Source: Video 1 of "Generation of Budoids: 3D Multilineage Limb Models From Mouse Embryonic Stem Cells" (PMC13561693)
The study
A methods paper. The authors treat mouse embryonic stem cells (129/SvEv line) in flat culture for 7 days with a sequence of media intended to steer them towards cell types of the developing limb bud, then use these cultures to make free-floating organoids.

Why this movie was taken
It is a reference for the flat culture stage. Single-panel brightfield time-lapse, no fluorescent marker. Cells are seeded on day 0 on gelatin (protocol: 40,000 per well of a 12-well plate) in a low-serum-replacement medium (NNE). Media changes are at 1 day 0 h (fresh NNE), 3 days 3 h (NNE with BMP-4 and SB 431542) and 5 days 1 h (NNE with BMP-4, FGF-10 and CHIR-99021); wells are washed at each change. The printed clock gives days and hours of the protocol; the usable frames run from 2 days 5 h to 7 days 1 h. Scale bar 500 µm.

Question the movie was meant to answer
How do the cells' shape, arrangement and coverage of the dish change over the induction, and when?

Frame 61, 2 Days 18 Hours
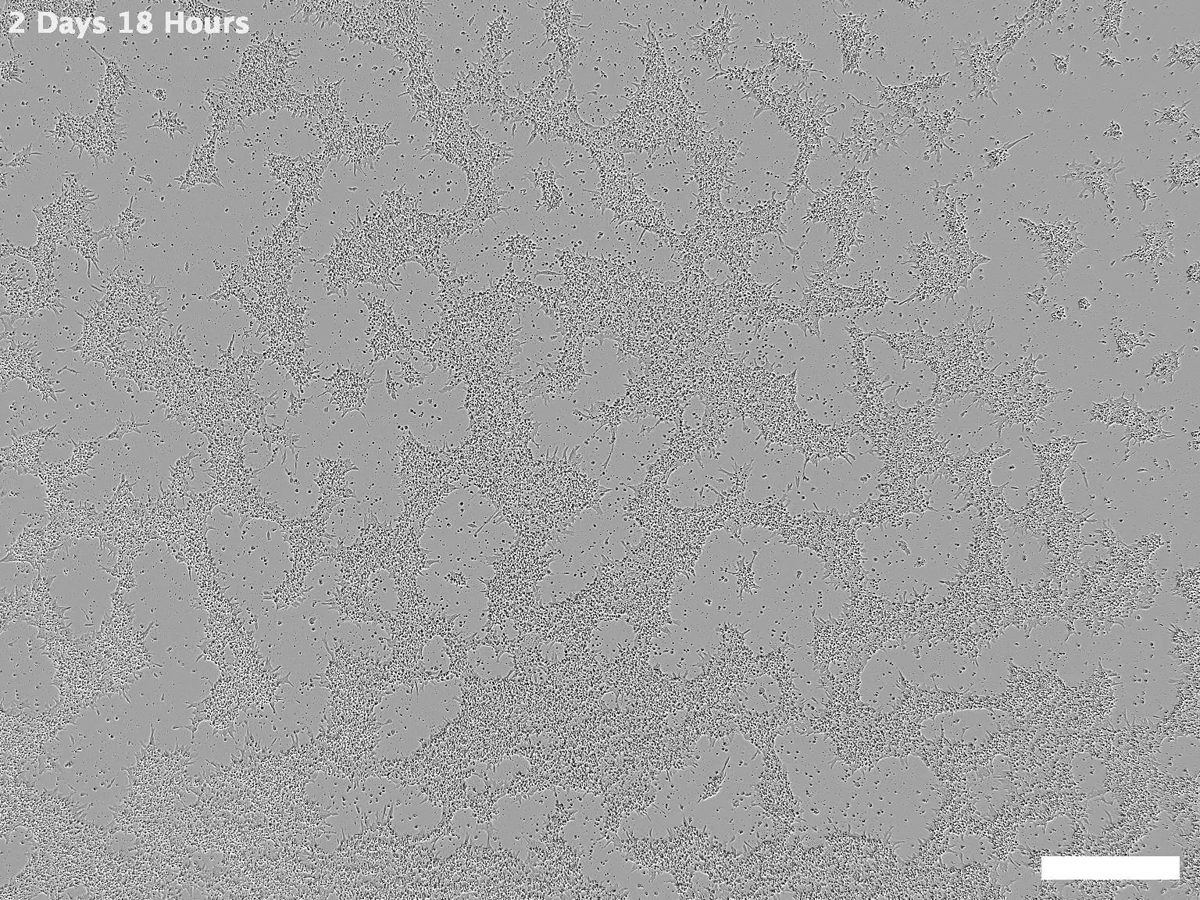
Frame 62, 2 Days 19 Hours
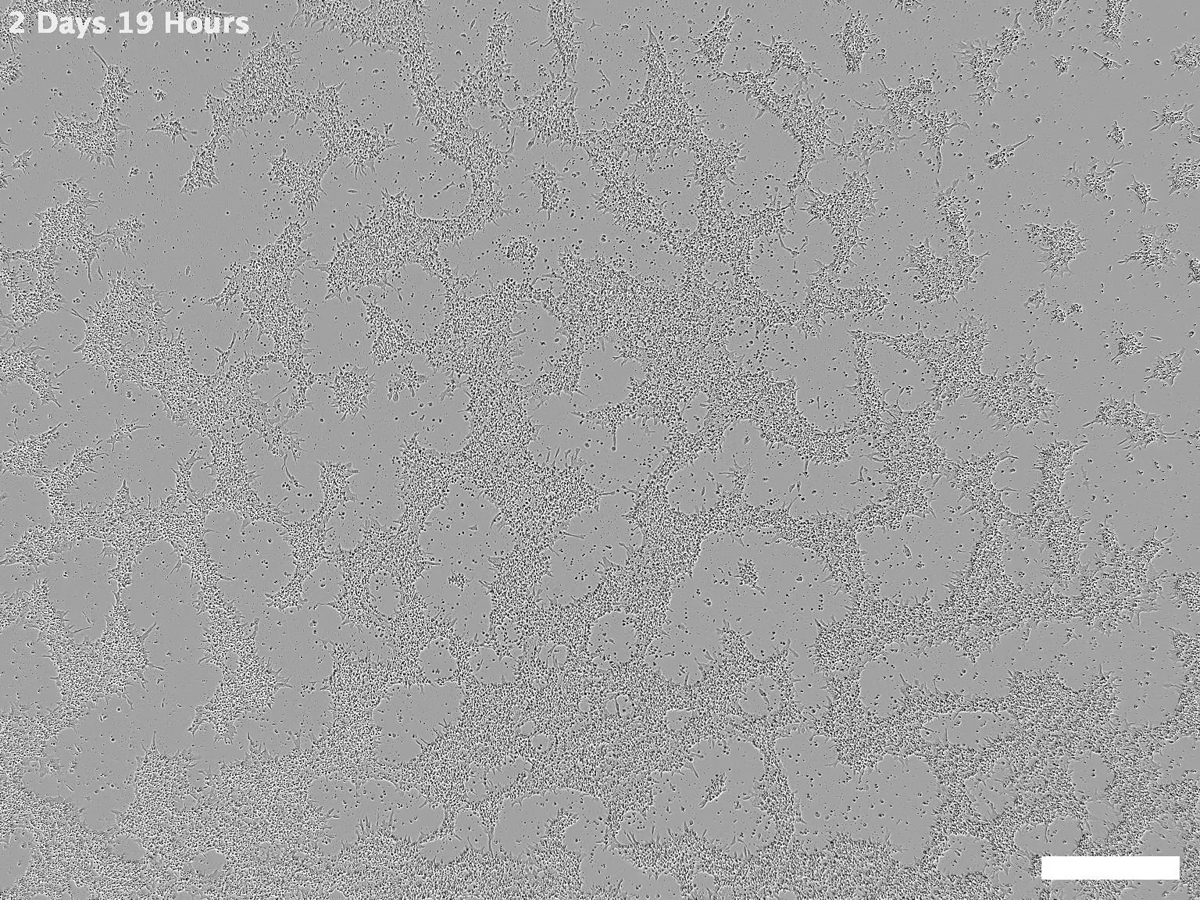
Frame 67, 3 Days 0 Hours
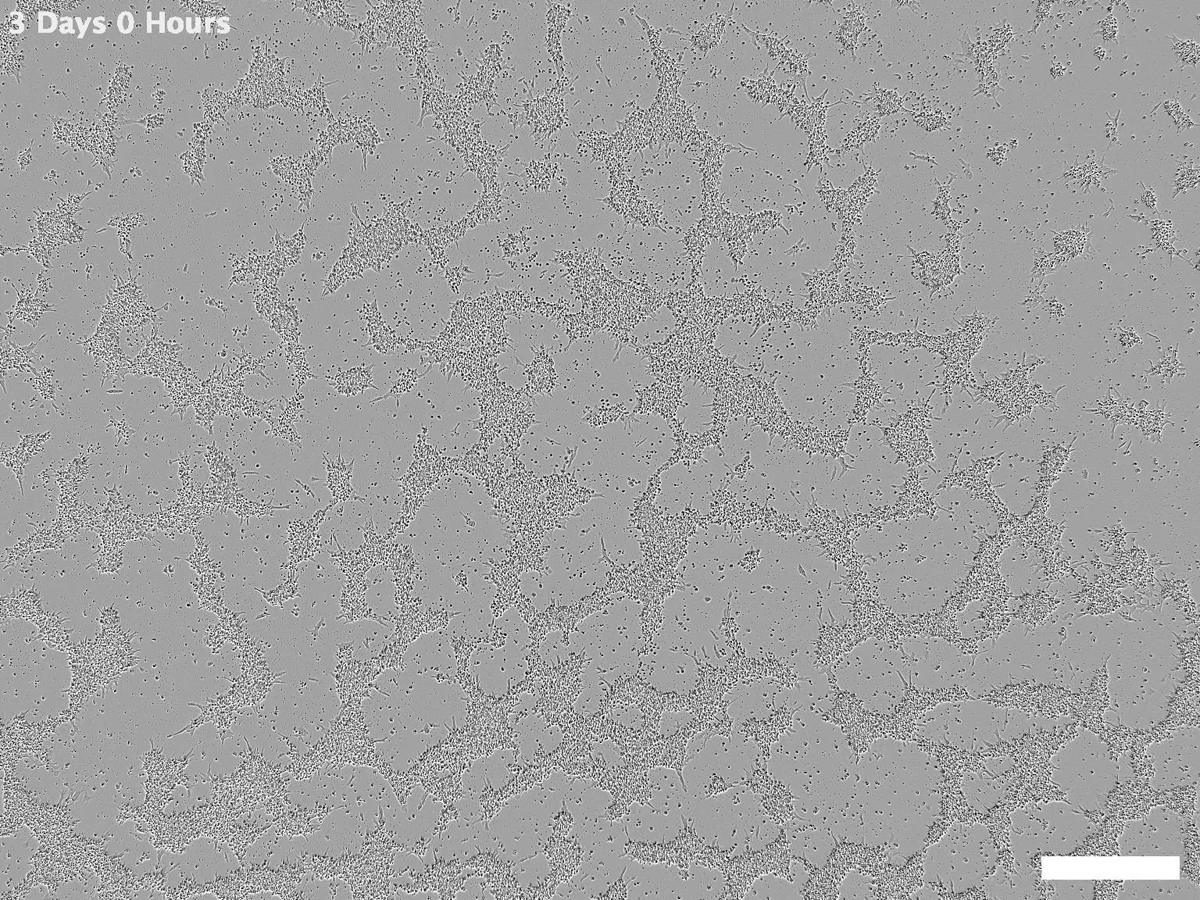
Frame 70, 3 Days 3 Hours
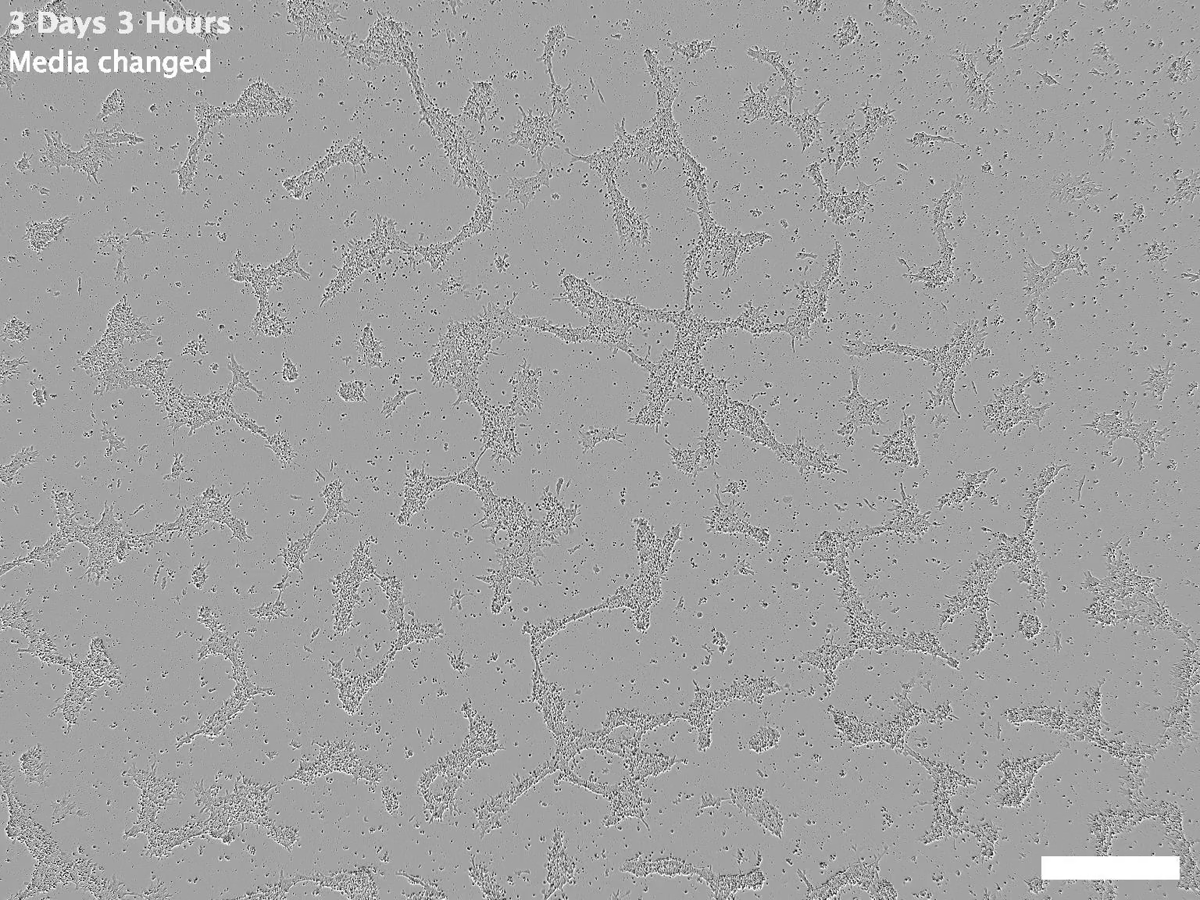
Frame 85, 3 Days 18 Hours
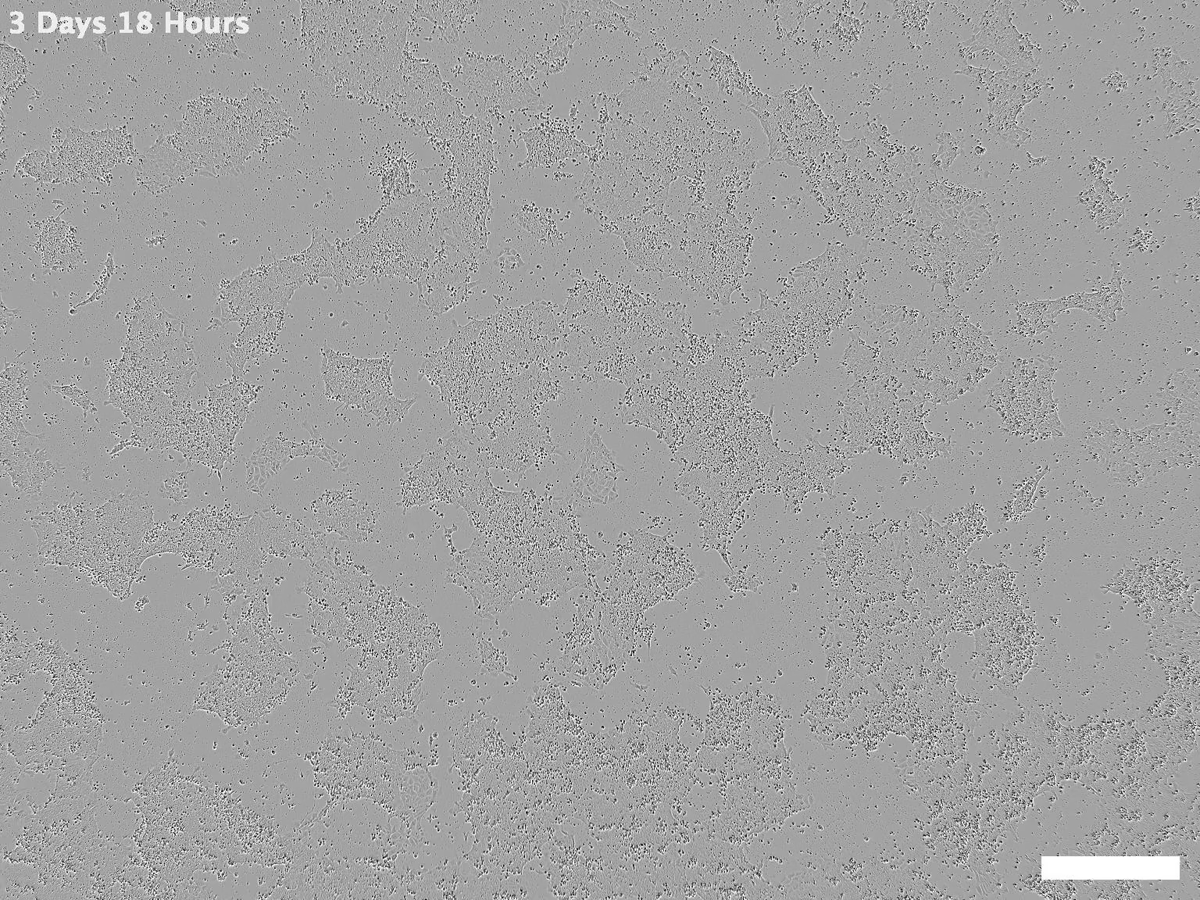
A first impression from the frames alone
Dewetting and rewetting of the dish by the same population, with reversal a few hours after the BMP-4/SB 431542 change. Seen in frames: the sheet opens smooth-rimmed holes and becomes cords in unchanged NNE. After the 3 days 3 h change the remnants first keep shortening into spiky islands, then from about 3 days 7-8 h spread into smooth-edged sheets. Known: in other epithelia, tissue spreading depends on the balance of cell-cell tension and substrate traction, and changing either can switch between wetting and dewetting. Inference: the delayed turn fits a signalling or transcriptional change in adhesion, but fresh medium or selective survival of better-attached cells could also do it. The absence of a second collapse about 41 h after the day 5 change weakens simple medium exhaustion, though confluence also stabilises the sheet.

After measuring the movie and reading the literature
Stem cell sheet shrinks, washes off, then re-spreads
In one filmed dish, a patchy sheet of differentiating mouse stem cells slowly pulls back into cords, loses about a third of its area in the hour of the day-3 medium change, and within 3-5 hours starts spreading again until the dish is covered; which ingredient of the change causes the turn was not tested.

What made the cells turn from shrinking to spreading cannot be tested here. There is one well, no fresh-medium or single-factor control, and the other movie shows floating aggregates. What follows describes one field.

The culture was never an unbroken sheet. Coverage peaked at 0.73 at 2 d 11 h and fell to 0.58 by 3 d 2 h. Existing gaps widened: 52 of 57 gap territories grew and 4 shrank, and gaps absent at the peak made up only 4.5% of final gap area. Rims were both smooth and spiky. Tissue near edges moved inward in 6 of 6 regions at two time points, and the sign reversed when frames were played backwards. This favours contraction over death alone, although individual displacements are noisy and falling total texture suggests some cells were also lost.

In the hour containing the medium change, coverage fell from 0.58 to 0.37, in 24 of 24 tiles. After alignment, 24% of the interior of covered areas had gone, against 2-3% in neighbouring hours. More area was lost than in the previous 15 hours. The protocol warns that day-3 cells wash off easily, so this step is best read as handling loss, and 'the same population' is better called the survivors.

For three hours area stood still: of 45 islands 14 grew and 19 shrank while cords broke up. From 3 d 6-8 h they spread; by frame 85, 46 of 48 island territories had grown, with outward motion in 6 of 6 regions at two time points. Lower texture per area suggests flattening, but relative expansion was no faster than on day 1-2, so growth may contribute.

My reading is contraction of a weakly attached culture, wash-off, then spreading and growth of survivors. A BMP-4/SB 431542 role is plausible, because the parent study obtained homogeneous epithelium with them and BMP-4 on day 3 elsewhere removes neural precursors and leaves ectoderm. Against it, retraction may already have been slowing (loosest threshold), and fresh medium and washing came together with the factors. The absence of later collapse is weak evidence in a confluent dish.

The authors report day-3 protrusions, death, wash-off and the epithelial outcome; retraction and timed reversal are not in the passages read. Figure 1 was unavailable. Tissue wetting and de-wetting is known; only this time course is new. An unwashed well and fresh medium with and without each factor would settle the cause.

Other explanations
1. BMP-4/SB 431542 switch adhesion or contractility (the reader's preference). For: turn 3-5 h after the change; SB431542 with BMP4 gave homogeneous epithelial cells in the parent study. Against: no control; lag fits recovery from a wash equally; retraction may have been slowing before the change (loose threshold); growth no faster than day 1-2. Necessary cause about 0.35; contributor with the rest, a further 0.3.

2. Medium exhaustion then refreshment. For: retraction starts about 35 h after the last NNE change. Against: no loss of cover about 42-45 h after the day-3 change (0.998, frames 112-115) or visibly in the last interval. Weak, since those dishes are confluent and the medium differs. Fresh medium, wash or selection together sufficient: about 0.35.

3. Death alone opens the gaps. For: dark rounded bodies; authors note many dead cells; total texture falls 61-69. Against: inward motion in 6 of 6 regions at two times, sign reversing on backward playback; isolated dark bodies per gap area 138 to 137 per mm² at 54-69, a weak negative because debris floats. Sole cause about 0.15; contributor likely.

4. Wash accounts for everything. Rejected for the 15 h before handling; it is the likely cause of the largest single loss.

5. Drift, focus or segmentation. Plate shifts about 18 px at the change, but the loss survives registration and lies in interiors and in 24 of 24 tiles. Rejected.

6. Proliferation alone re-covers the dish. For: rate matches day 1-2. Against: sign change from contraction to outward motion within hours, falling texture per area. Contributor, about 0.1 alone.

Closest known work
Nearest for the behaviour: PMC11378474 (opened), a review of active wetting and de-wetting. It describes Pérez-González et al., where human breast cancer cell monolayers wet for about 24 h then de-wet over 36 h with induced E-cadherin, by competition of traction and intercellular contraction, and hole formation in de-wetting sarcoma monolayers. Same: spreading then retraction. Different: cell type, and no reversal after a medium change in the passages read. The primary papers did not appear in my searches and were not read.

Nearest for the system: PMC12662206 (opened), same protocol; high cell death on day 3, homogeneous epithelial cells with SB431542+BMP4; no retraction or re-spreading in the passages read; its supplementary figures not seen.

PMC2562986 (opened): mouse ES cells given BMP-4 on days 3-5; neural precursors die and remaining cells become K18+ ectoderm. Same selection-plus-commitment idea; no coverage time course in passages read.

PMC9263165 (opened): embryoid-body keratinocyte route, loosely related. PMC12442610 (opened): no match for my search words.

Left as new: only the measured time course (gradual retraction, wash loss, pause, re-spreading) in one well of this protocol.

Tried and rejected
Simple texture threshold: counts debris as cells; replaced. Slower debris-resistant version returned no output; rerun as a check. Isolated dark-body count as a death measure: flat before the change, weak because debris floats. Day-1 change as a fresh-medium control: growth continues at a similar rate, but those colonies were not retracting, so it does not test reversal. Day-5 change: total texture falls about 21% but cover stays at least 0.99. From about 6 d the confluent layer thickens into ridges and clumps without bare dish; not counted for or against. Backward-playback check of the motion measure: sign reverses in 4 of 4 pairs but exposes an outward bias of 0.2-0.5 µm/h, so the outward value at frame 73 was dropped. Claim that remnants keep shrinking in area after the change: rejected (14 of 45 grow, 19 shrink, median 1.01x).

